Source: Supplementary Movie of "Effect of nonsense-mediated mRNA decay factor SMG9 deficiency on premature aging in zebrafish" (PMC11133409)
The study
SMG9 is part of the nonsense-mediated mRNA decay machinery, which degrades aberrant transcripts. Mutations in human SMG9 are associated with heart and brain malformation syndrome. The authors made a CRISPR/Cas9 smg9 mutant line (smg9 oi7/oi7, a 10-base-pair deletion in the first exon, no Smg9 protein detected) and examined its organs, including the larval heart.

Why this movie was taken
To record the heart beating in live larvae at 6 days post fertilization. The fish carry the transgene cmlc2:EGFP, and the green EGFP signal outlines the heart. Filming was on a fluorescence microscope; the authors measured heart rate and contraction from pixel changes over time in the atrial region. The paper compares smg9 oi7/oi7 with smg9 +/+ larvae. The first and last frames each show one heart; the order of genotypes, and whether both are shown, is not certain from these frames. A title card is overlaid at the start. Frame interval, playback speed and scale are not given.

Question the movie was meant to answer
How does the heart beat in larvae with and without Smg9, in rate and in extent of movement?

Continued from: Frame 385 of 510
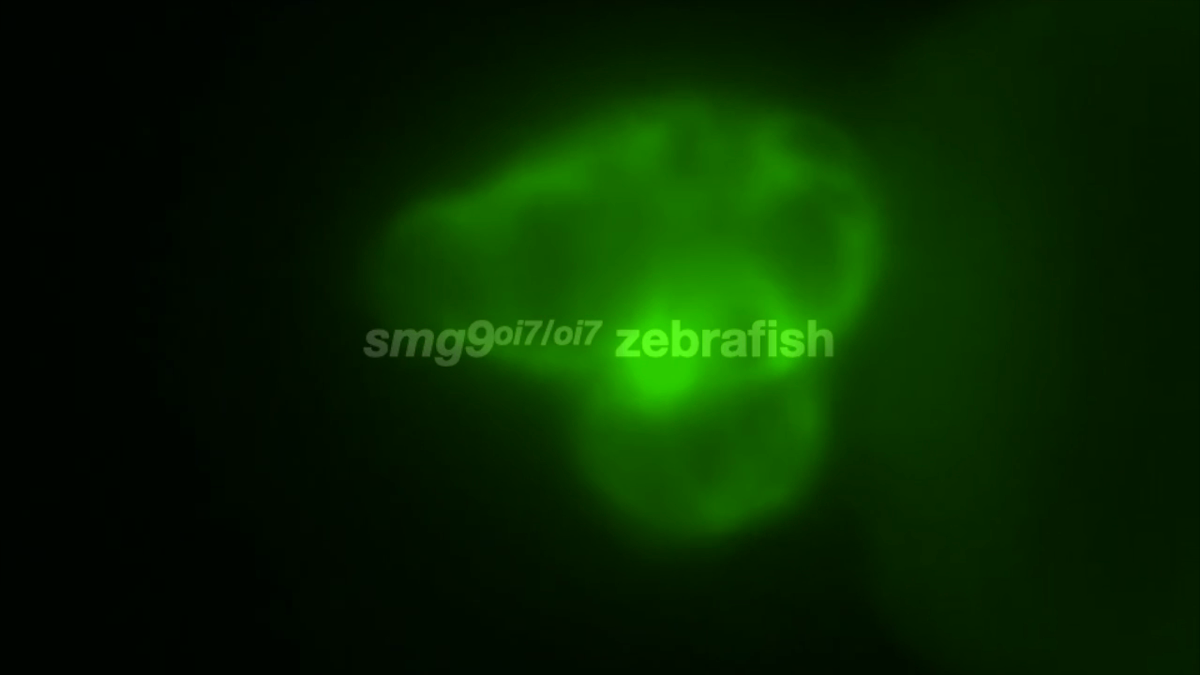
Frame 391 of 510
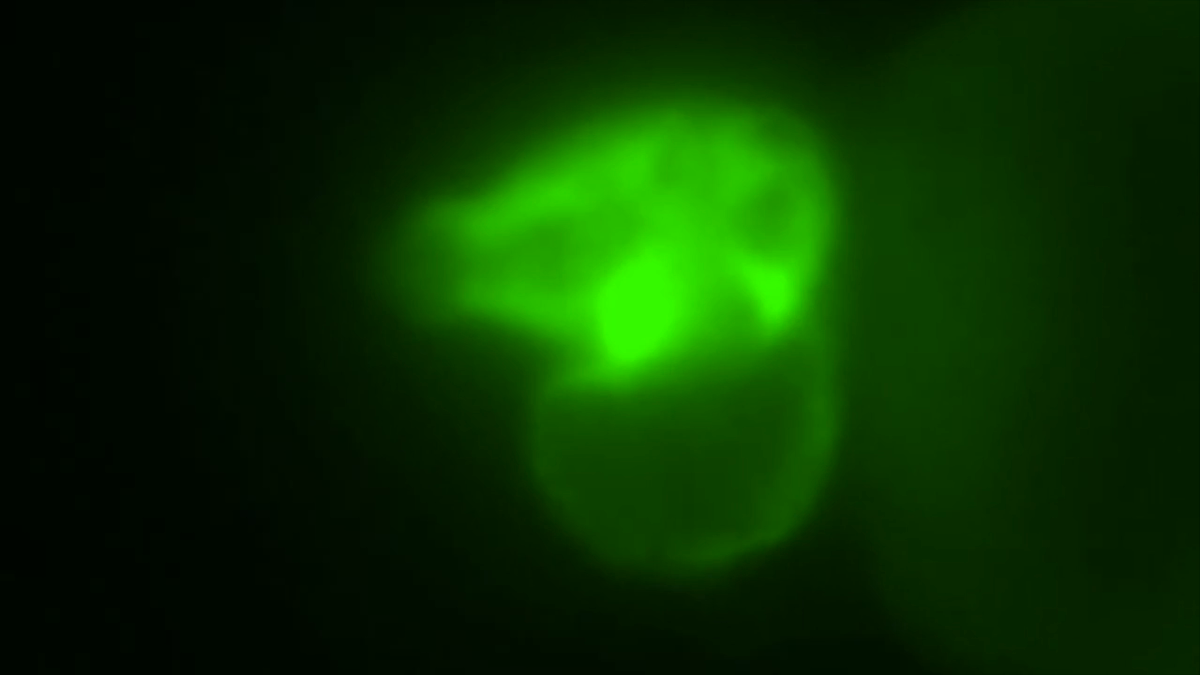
The mutant ventricle is contracting while the presumed atrium relaxes and refills, so muscle without detectable Smg9 still completes the exchange between chambers. The atrium is small at 385, creases along one side at 386–387 as it slackens, then rounds out, nearly levelling off by 390–391. Contracted, it is about one-fifth narrower than at 391. Similar, nearly full outlines at 381 and 391 fit a cycle close to ten frames.

The ventricle's narrow end draws in through about 388–389, its opposite wall from 388 to 390, and the narrow end is moving out again by 391. That late shift may partly be the chamber swinging. The clearest sign of preserved atrioventricular conduction is still the alternation, atrium first and ventricle after it.

The junctional muscle shifts into the ventricle by 387–389, which probably lengthens the atrium and helps draw blood in: the atrium gains length at this stage before it gains width. The ventricle brightens while the atrial wall stays thin and dim, consistent with compaction and stretch beyond the fade-in.

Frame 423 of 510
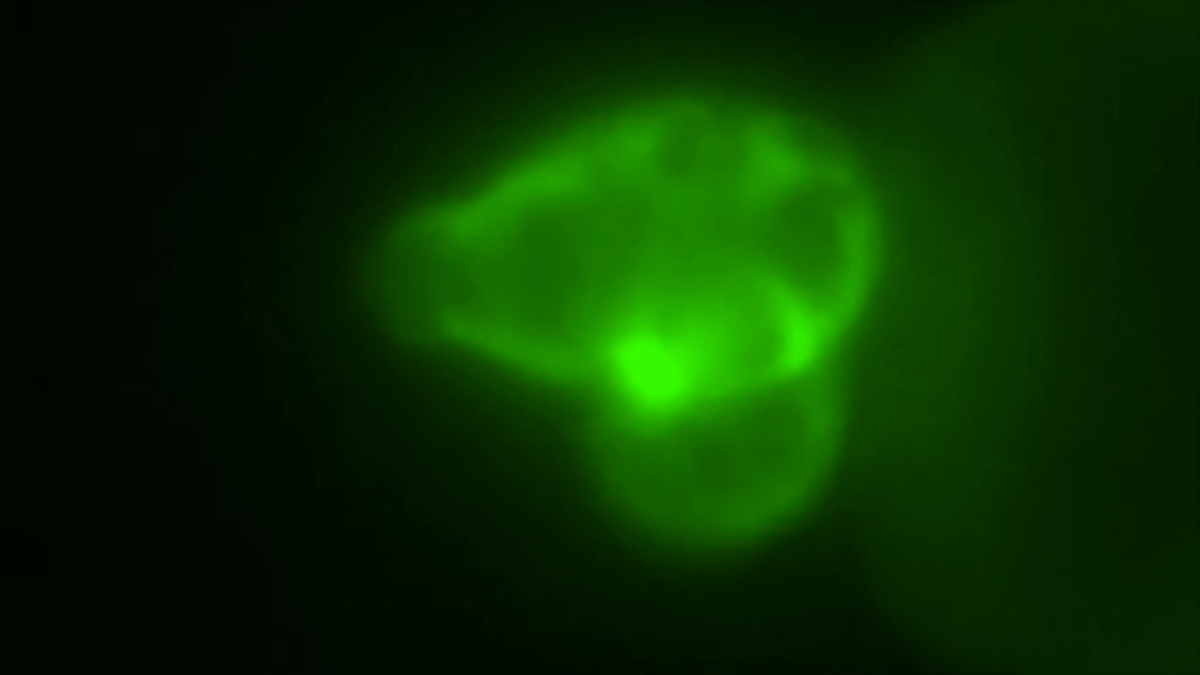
The mutant heart keeps its rhythm over about three more beats, so loss of detectable Smg9 has not made pacemaking or chamber alternation irregular here. Although these frames come from different beats, they sample successive phases. The presumed atrium is small and creased at 396, then fuller and rounder at 407 and 418, with near-full states at 391, 402 and 412. At 423 it is tightly contracted. This order fits a cycle of about 9.5–10 frames, with slow refilling and abrupt emptying.

By 423 the atrium is about one-fifth narrower than at 391 and also shorter, partly because the junctional muscle has moved toward it. Width alone therefore understates its stroke, and weaker shortening than wild type remains only a hint.

The ventricle is now broad and dim, its muscle probably stretched by atrial blood. At 407–418 its narrow end is drawn in; at 402 and 412 that end is out while the opposite wall is in, so some of this motion is probably the heart swinging.

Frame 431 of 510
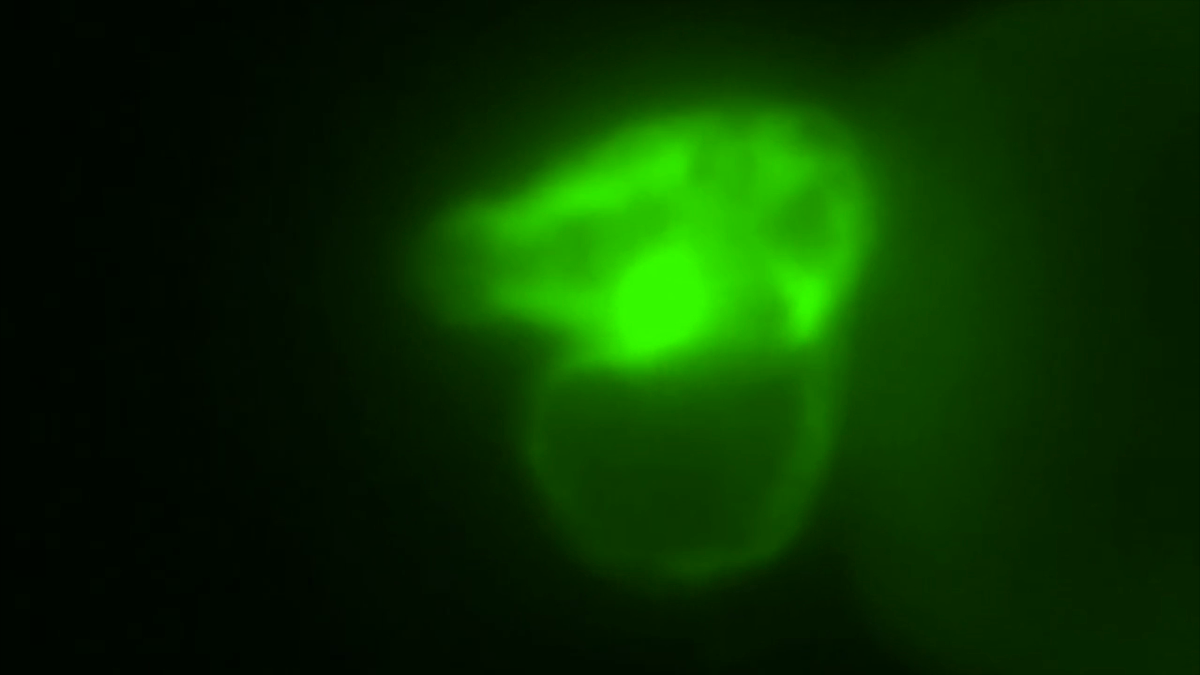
The mutant ventricle now contracts and draws the atrioventricular junction into itself, and the presumed atrium relaxes and refills. Between 424 and 428 the ventricle's narrow end retracts, then nearly holds, as its muscle compacts and brightens through 431. This is sustained shortening rather than a brief twitch, so cardiomyocytes without detectable Smg9 can still maintain systole.

Atrial refilling has two steps. The junctional muscle shifts first, mostly by 427, while the far atrial wall barely moves and creases from about 425 to 427. The wall then rounds out and moves outward by 430–431. So the atrium lengthens for about three frames before it widens, whereas the wild-type atrium lengthened and widened together. Ventricular shortening probably stretches the slack atrium and lowers its pressure before venous inflow distends it, though uneven relaxation could also crease the wall. Pressure and flow are unseen.

From contracted to refilled, the atrium gains a little over a quarter in width and more than half in length. Width alone therefore misses much of the mutant stroke, and part of that length comes from the ventricle pulling the junction rather than from the atrium's own muscle.

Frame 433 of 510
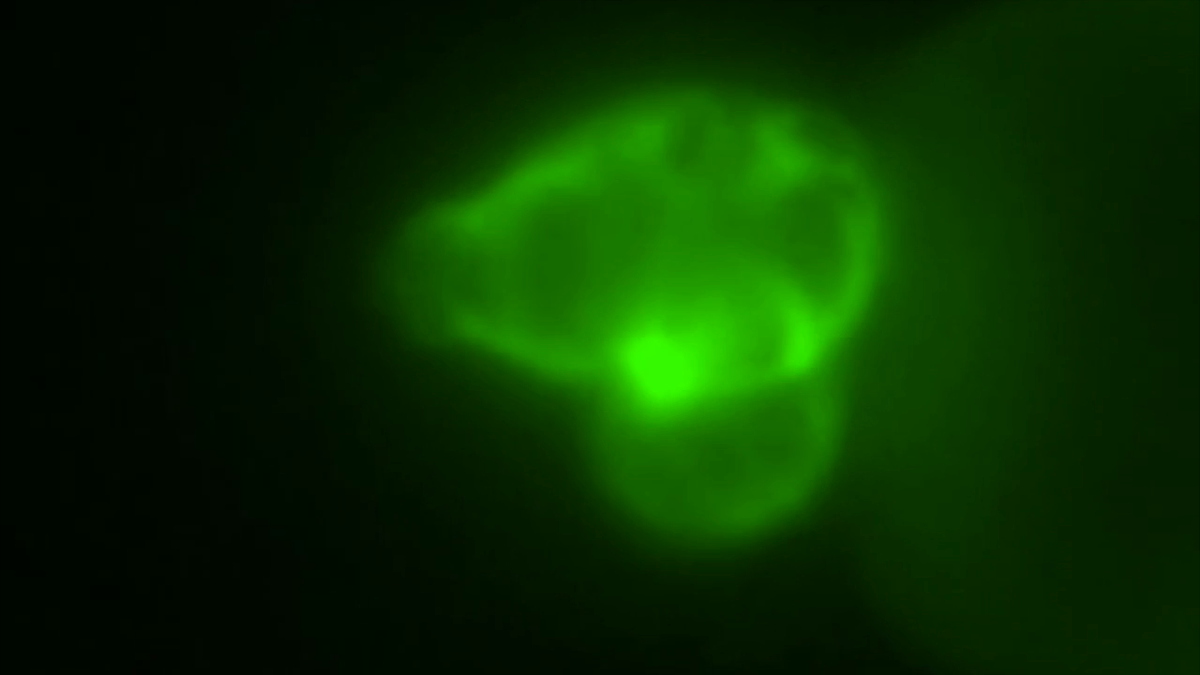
The mutant's presumed atrium now contracts and fills the relaxing ventricle. Within two frames the atrium loses about one-fifth of its width and nearly a third of its length, almost reversing a refilling that took about seven frames. Its EGFP haze brightens as cardiomyocytes shorten and gather around a smaller lumen, so this is active contraction rather than simple displacement.

The wall on the ventricle's narrow-end side moves furthest inward, while the opposite wall barely shifts, probably because it is tethered to neighbouring tissue. The atrioventricular muscle has made more than half its move toward the atrium by 432, before the far atrial wall has moved much. Ventricular relaxation probably releases the junction just as atrial shortening pulls on it.

The ventricle dims and its narrow end and junction-side wall move outward, fitting stretch by incoming blood, though flow is unseen. Strong contraction at both 423 and 433 again supports a cycle near ten frames.

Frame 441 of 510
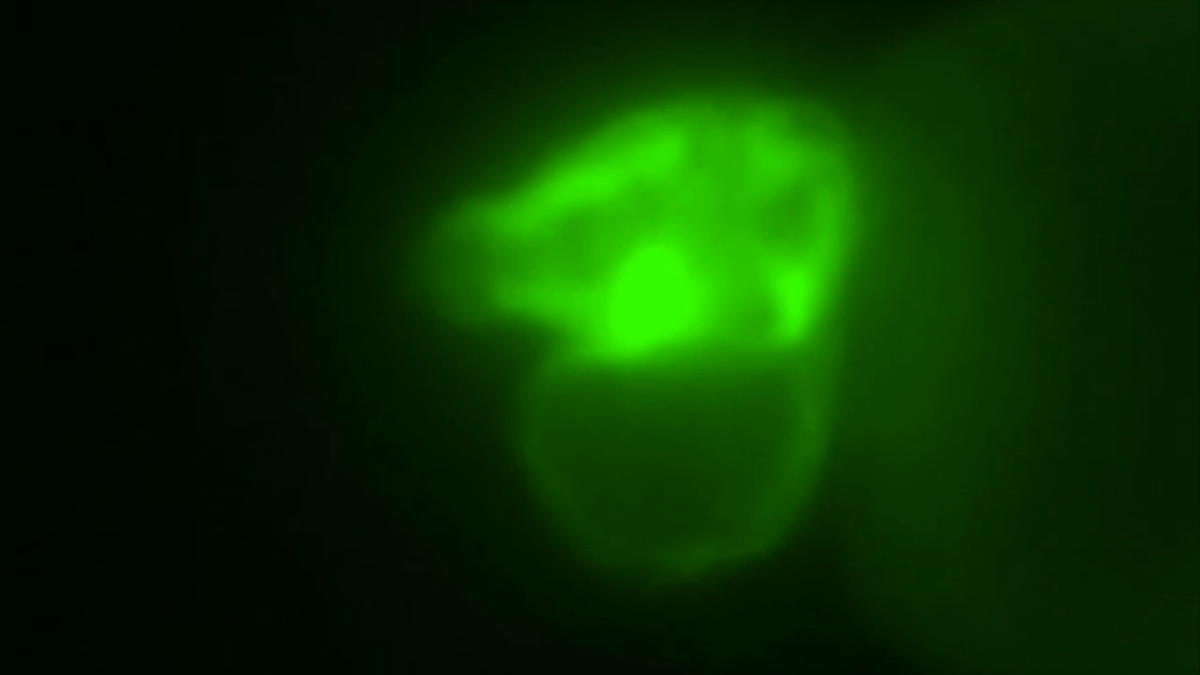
The mutant heart passes from atrial to ventricular contraction again. The atrium is already small at 433 and barely changes at 434, while the ventricle lengthens slightly and only then shortens. That brief pause between the two contractions fits preserved atrioventricular delay.

By 436 the ventricle's narrow end and the junctional muscle are moving inward, and its opposite wall follows by 437–438. Its muscle compacts and brightens to 441, leaving the chamber about 15% shorter along its long axis. The dim pockets between bright strands may be trabeculae, which in other work begin to form at about 60 hours [PMC11408654].

The slack atrium creases at 435–438 and rounds out by 440–441, gaining about a quarter in width and more than half in length. Much of that length comes from the ventricle pulling the junction away, so ventricular systole probably helps fill the atrium. The width hardly changes until about 438, after the junction has made most of its move. Creasing at 426 and again at 436 keeps the cycle near ten frames, and stroke shows no progressive weakening.

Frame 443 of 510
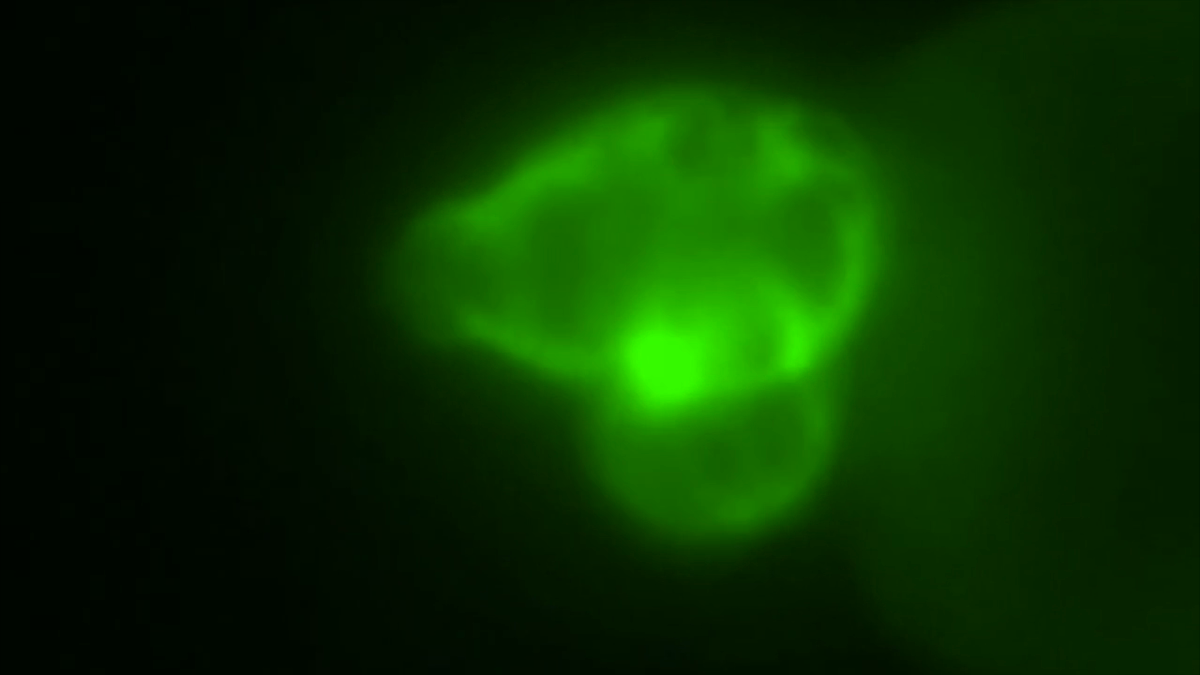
The mutant atrium (still a presumed identity) contracts again and refills the ventricle just as that chamber relaxes. In two frames the atrium loses about a quarter of its width and over a third of its length. Roughly half of its narrowing is done by 442, and its haze brightens as the cardiomyocytes gather round a smaller lumen. In other work, ventricular filling in zebrafish depends largely on atrial contraction [PMC8771564], so this brisk stroke probably still does most of the filling without detectable Smg9.

The ventricle lengthens by about 15%, regaining what it lost in systole. It dims as its muscle spreads, and the dark pockets between its bright strands widen, as trabecular recesses would if blood entered them. The junctional muscle has made about four-fifths of its move by 442, the far atrial wall less than half. As at 432, the junction leads, probably because the ventricle lets go of it just as the atrium starts to pull.

Strong contraction at 423, 433 and 443 indicates a regular cycle of about ten frames.

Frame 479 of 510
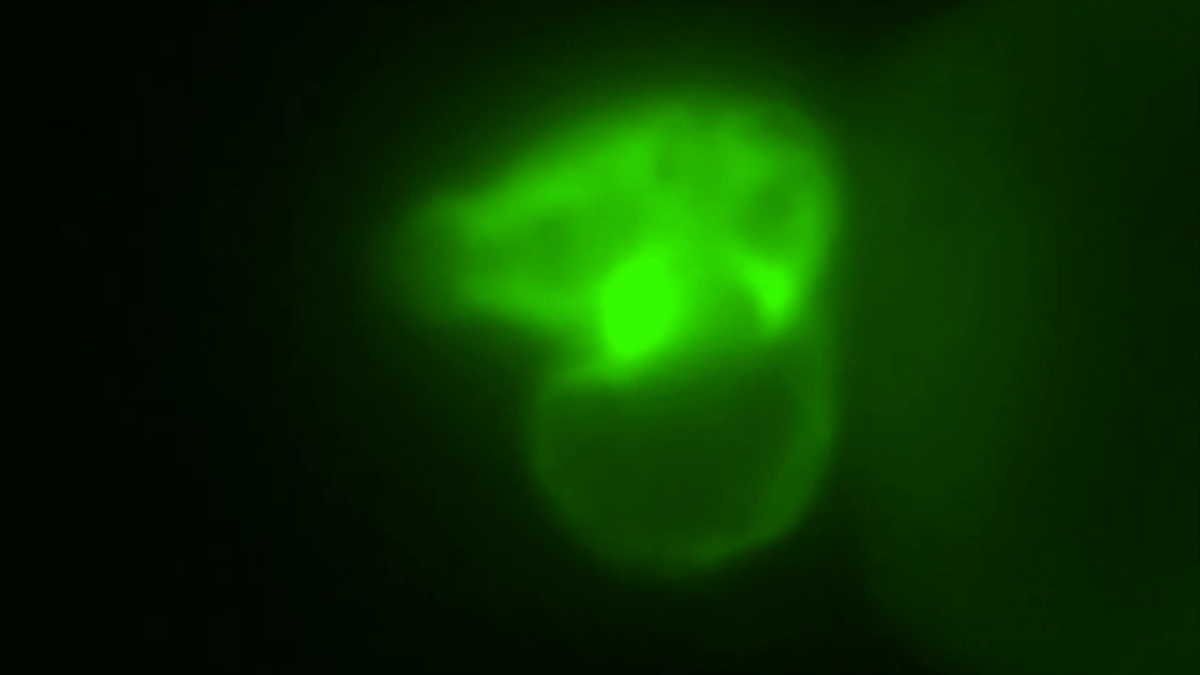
The mutant heart keeps a steady rhythm for about three and a half more beats, with no loss of stroke. The presumed atrium is equally contracted at 443 and 473 and similarly refilled at 449 and 479, which fits a cycle of just under ten frames. Against just under nine in the wild type, that is a beat roughly a tenth slower, if both clips share timing. Slower pacemaker depolarization could cause it, but so could temperature, anaesthesia or ordinary differences between fish.

Ordered by phase across beats, the atrium is small (473), creased and slack (455), rounder (467) and expanded (449, 479), then near its fullest at 461 as contraction begins. The two junctional bands lie farthest apart at 461, probably because the distended atrium stretches the canal before contracting.

By 479 the ventricle is about a tenth shorter and clearly brighter than at 443, and the junction has been drawn into it. The atrium is nearly a third wider and more than half as long again. Contraction without detectable Smg9 is therefore sustained, although each stroke still narrows the atrium by only about a quarter, against a third in the wild type.

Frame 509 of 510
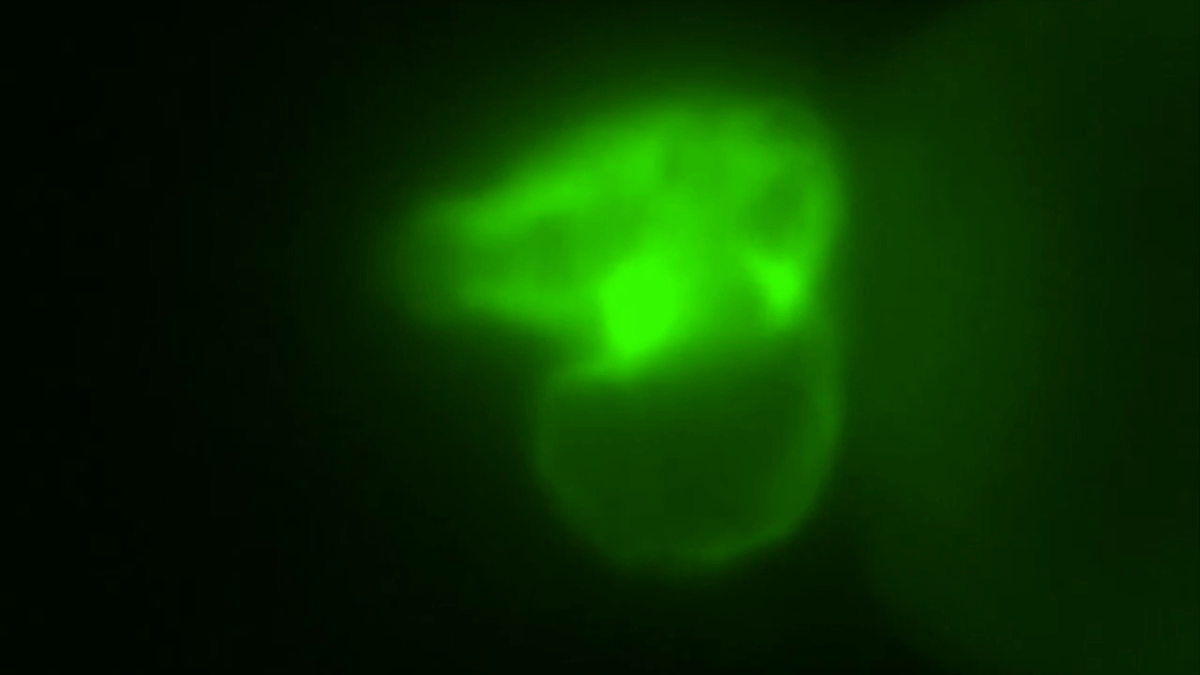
The mutant heart pumps through three more beats and ends the movie with rhythm and stroke intact. The presumed atrium is small, with a slack, creased wall, at 484, 494 and 504 and refilled at 489, 499 and 509, while the ventricle does the reverse. These small states come a few frames after each contraction, when the junction is already being drawn back into the ventricle. The full strokes between them, near 481, 491 and 501, still narrow the atrium by somewhat over a fifth and shorten it by about two-fifths, with no progressive loss, so cardiomyocytes without detectable Smg9 show no fatigue here.

The return to nearly the same state at 509 as at 479 supports a cycle just under ten frames. The junctional muscle sits deepest in the ventricle at 489, less so at 499 and 509, so the beats are sampled at slightly different phases.

The movie therefore hints at slightly slower pacemaking in this mutant, and at an atrium that narrows less and rounds out later than the wild type's. In one fish this does not establish the weaker contraction announced in the title. That would need matched atrial measurements across many fish, and a cause, whether persistent aberrant transcripts or altered heart formation, remains unseen.

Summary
The larval heart pumps by alternation: a thin-walled chamber, probably the atrium, contracts into a thicker tapered one, probably the ventricle, which then contracts while the atrium refills. EGFP in cardiomyocytes shows wall motion, not calcium, voltage or blood flow.

The heart behind the opening title is a still, fading out from frame 30. It matches the wild-type heart in atrial contraction (154) almost exactly. The smg9+/+ heart emerges by about frame 123 and beats until its clip fades out between 271 and 281, with a steady cycle of 8.8 frames. Its atrium empties in about two frames and starts widening again at once, and its lumen narrows to about half.

The smg9 oi7/oi7 heart emerges near 363 and beats to the end, with a steady cycle of 9.8 frames. Its atrium contracts within about two frames (for example 431–433 and 441–443), then stays narrow and creased for three or four frames while the ventricle shortens and draws the atrioventricular junction into itself. Excitation, contraction and chamber order therefore persist without detectable Smg9, with no irregularity or fatigue.

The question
The movie answers this partly. Both hearts beat regularly, with intervals varying by only about 0.1–0.2 frames. The mutant's cycle is about 11% longer, but this means a slower rate only if both clips share timing, and no absolute rate can be given. The extent of movement differs in pattern. Atrial width falls by about a third in every wild-type beat and by a little under a quarter in the mutant. Atrial length falls by about a third in the wild type and two-fifths in the mutant, partly because the ventricle moves the junction. Width and length together shrink by a similar factor, to about half. The smaller narrowing agrees with the impaired contraction stated in the title, but the deficit is modest and depends on direction, and the two hearts may be oriented differently. One fish per genotype cannot separate genotype from individual variation.

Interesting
1. The mutant atrium lengthens before it widens: the ventricle pulls the junction inward while the atrial wall creases (425–427, 435–438). The wild-type atrium lengthens and widens together and stays rounded (188–194). The mutant muscle might relax slack, or venous inflow might be weak; either is a guess from one fish. Tracking blood cells, junction and atrial wall together in both genotypes would test it.

2. Bright strands and dim pockets are clearer in the mutant ventricle (433, 443) than in the wild type. They may be trabeculae and recesses, but focus, brightness or orientation could explain the difference, so confidence is low. Light-sheet imaging of matched hearts, with trabeculae counted, would resolve this.

3. The mutant's cycle is slightly longer yet its chamber order is preserved, which might mean slower pacemaker firing with conduction largely intact. Confidence in the longer cycle in frames is high, in a Smg9 effect low. Optical mapping of voltage or calcium in temperature-matched siblings, followed by smg9 rescue, would test both firing rate and atrioventricular delay.

